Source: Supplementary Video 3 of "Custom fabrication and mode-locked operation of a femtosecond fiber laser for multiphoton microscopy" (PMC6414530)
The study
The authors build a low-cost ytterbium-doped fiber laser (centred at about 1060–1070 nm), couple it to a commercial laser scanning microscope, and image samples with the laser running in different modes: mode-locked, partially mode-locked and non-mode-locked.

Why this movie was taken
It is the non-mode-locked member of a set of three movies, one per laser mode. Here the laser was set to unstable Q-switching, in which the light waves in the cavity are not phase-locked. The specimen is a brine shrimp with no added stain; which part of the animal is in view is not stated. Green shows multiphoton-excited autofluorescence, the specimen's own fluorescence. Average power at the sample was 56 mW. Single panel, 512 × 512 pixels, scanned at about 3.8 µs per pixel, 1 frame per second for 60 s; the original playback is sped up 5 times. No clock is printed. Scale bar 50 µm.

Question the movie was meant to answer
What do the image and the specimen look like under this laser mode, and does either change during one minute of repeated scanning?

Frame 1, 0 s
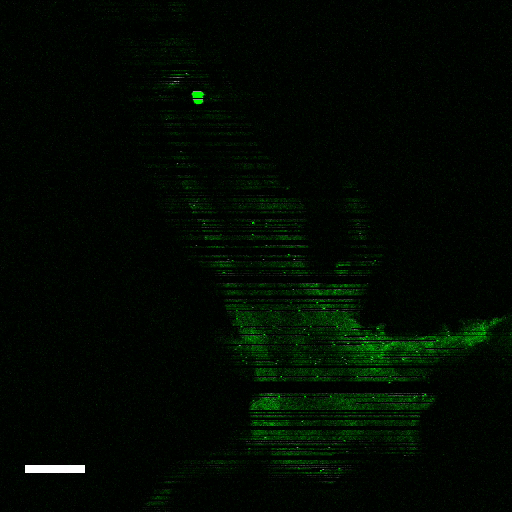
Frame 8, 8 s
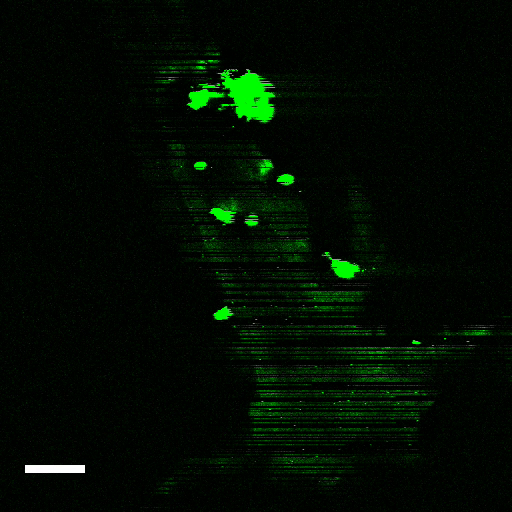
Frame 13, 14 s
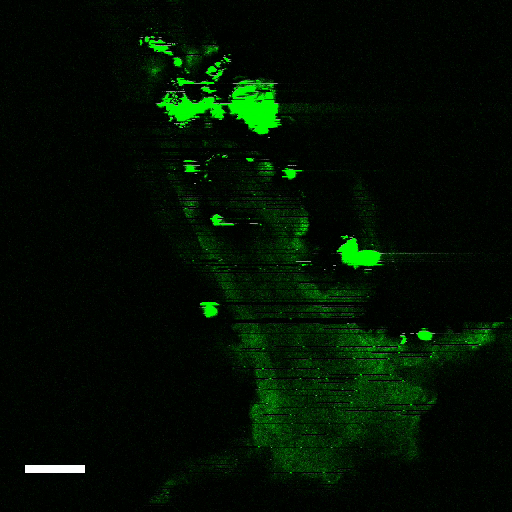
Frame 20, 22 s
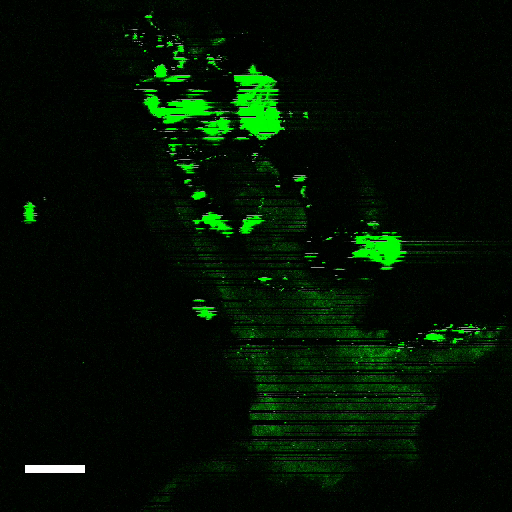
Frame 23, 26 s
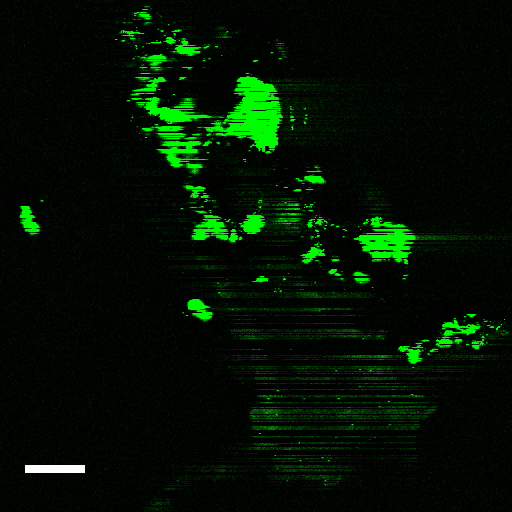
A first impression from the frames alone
Single-pixel specks mark the exact places where burns ignite on the following scans. Seen: a pixel-scale saturated speck in mid-extension at 0 s lies where a burn about 10 µm across sits at 1 s. A speck near the far end at 2 s becomes the burn at 5-6 s that explodes by 8 s. A speck on the flank at 6 s is a compact burn at 8 s, and specks at the fork at 2-6 s precede the large fork burn at 8 s. Many other specks in the broad body never grow. Inference: ignition has two steps. One giant Q-switched pulse probably makes a microscopic absorbing defect or bubble nucleus, which later passes enlarge only if local absorption or poor heat loss allows it. The notes call burns local and self-feeding but do not identify this nucleation step or its low conversion rate.

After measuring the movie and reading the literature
Most laser specks don't predict where tissue burns
In one movie of a brine shrimp under a badly pulsing laser, the scattered bright pixels look mainly like flashes of the laser's own bursts: in the broad body only 3 of 279 were followed by a nearby burn, as chance predicts, and 9 of 18 burns had no visible speck before them.

First, what cannot be tested: only one movie has this laser mode, there is no pulse record with it, and nobody inspected the tissue. Cause is therefore inferred throughout, and the counts apply to this movie only.

The proposal was that pixel-sized flashes mark microscopic injuries from which burns grow on the next scans. Of four examples, one is clean: a 4-pixel speck in frame 1 lies inside a 102-pixel burn in frame 2. The far-end and flank 'specks' are already saturated blobs of 23 and 22 pixels over four or five scan lines, and the fork has a 13-pixel blob by frame 3. Blobs lit over several milliseconds are lasting objects, probably young burns. Blobs of 7-29 pixels do predict burns (16 of 28, 3 expected), so the test can detect a link.

In the broad body, 3 of 279 isolated specks were followed by a burn nearby, with 2.7 expected. The same test on body blobs gave 5 of 14. Isolated body specks also do not reappear on the next scan beyond chance (10 of 401, 7.7 expected). Looking back, 9 of 18 burns had no visible precursor, 7 had a blob, and 2 had only specks; dark scan lines may hide some precursors.

What are the specks? 100 of 303 have a partner on the same scan line about 37 pixels away, where 38 would be expected, and neither control movie shows that spacing. At 3.8 µs per pixel this suggests a laser burst every 140 µs or so. Specks are commonest on bright tissue. I read them as ordinary fluorescence lit by single Q-switched bursts. About half of the specks have no partner and cannot be tested, and the paper's radio-frequency spectrum shows a broad hump with no visible 7 kHz line (Fig. 6d).

Evidence the other way is real. In the narrow extension 9 of 24 specks preceded burns, against 1.75 expected, from four places of which some were already glowing. Isolated specks preceded 4 of 18 burns, against 0.9 expected. A local weak spot that both flashes and burns, or slow damage with rising glow, would give the same excess. Growing fluorescent damage spots are known from brain tissue scanned with a stable laser (PMC4208781).

The paper reports sporadic signal and burst-driven photodamage, not specks or ignition sites. As a general ignition rule the claim is not supported; in the extension it stays open but unproven.

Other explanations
1. Two-step ignition by one giant pulse leaving a defect (first reader): for, one clean case (frame 1 to 2) and the upper-extension excess (9 of 24 vs 1.75, four places); against, 9 of 18 burns lack a visible precursor and body specks convert at chance. As a general rule 7%; at one or a few upper sites 25-30%.
2. Gradual rise in fluorescence before burning (cumulative damage): for, glow at (206,229) rises 11.5, 14.9, 32.9 and at (65,200) from 11 to 43 before the burn; against, absent at (165,204), (314,222), (43,158). Explains some upper burns; about 50% for those, none proven.
3. Shared location: both specks and burns favour strongly excitable or absorbing upper spots, with no causal link. Would explain the excess; controls matched brightness only in mode-locked movie. 35% for the excess.
4. Detector noise or video artefact: none >=150 in a 2,819-px dark patch in frames 1-6, and specks follow tissue brightness. 3%. White colour of one-line specks is probably chroma subsampling (inference).
5. Precursors hidden in dark lines: cannot be excluded for some of the nine; does not explain the body forward result.
6. Debris or bubbles moving in: plausible at (202,37), outside the animal; not testable.

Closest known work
PMC6414530 (source, opened): same movie; attributes signal bursts and photodamage to pulse fluctuations. Left over: the speck spacing and the failed speck-to-burn link, both minor. PMC4208781 (opened, passages; nearest independent paper): repeated scanning of brain tissue gives local fluorescent spots that grow in number and size, with carbon particles that may add heating and late bubbles. Same: local growing spots under scanning. Differs: no Q-switched bursts or speck test, over a hundred scans. PMC4128758 (opened, passages): optical breakdown and its luminescence, Drosophila embryos, no burn precursors. PMC10939229 (opened, search words found only references). PMC12714703 (not opened, abstract only): nanosecond fibre laser imaging.

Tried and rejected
Raw 1-px specks gave 16 hits of 384 vs 6.3, but hits cluster in a few upper places; with dark surroundings and brightness-matched controls the body effect vanished and the upper one remained. Raw speck recurrence was above chance (137 of 921 vs 61); among isolated body specks it was not (10 of 401 vs 7.7). Burn threshold and size varied. Cannot be run: registration of raw files, a second non-mode-locked animal, stopping after a first speck, histology. Displayed times run slightly ahead of one frame per second, so frames are used. Searches found no speck-to-burn study.

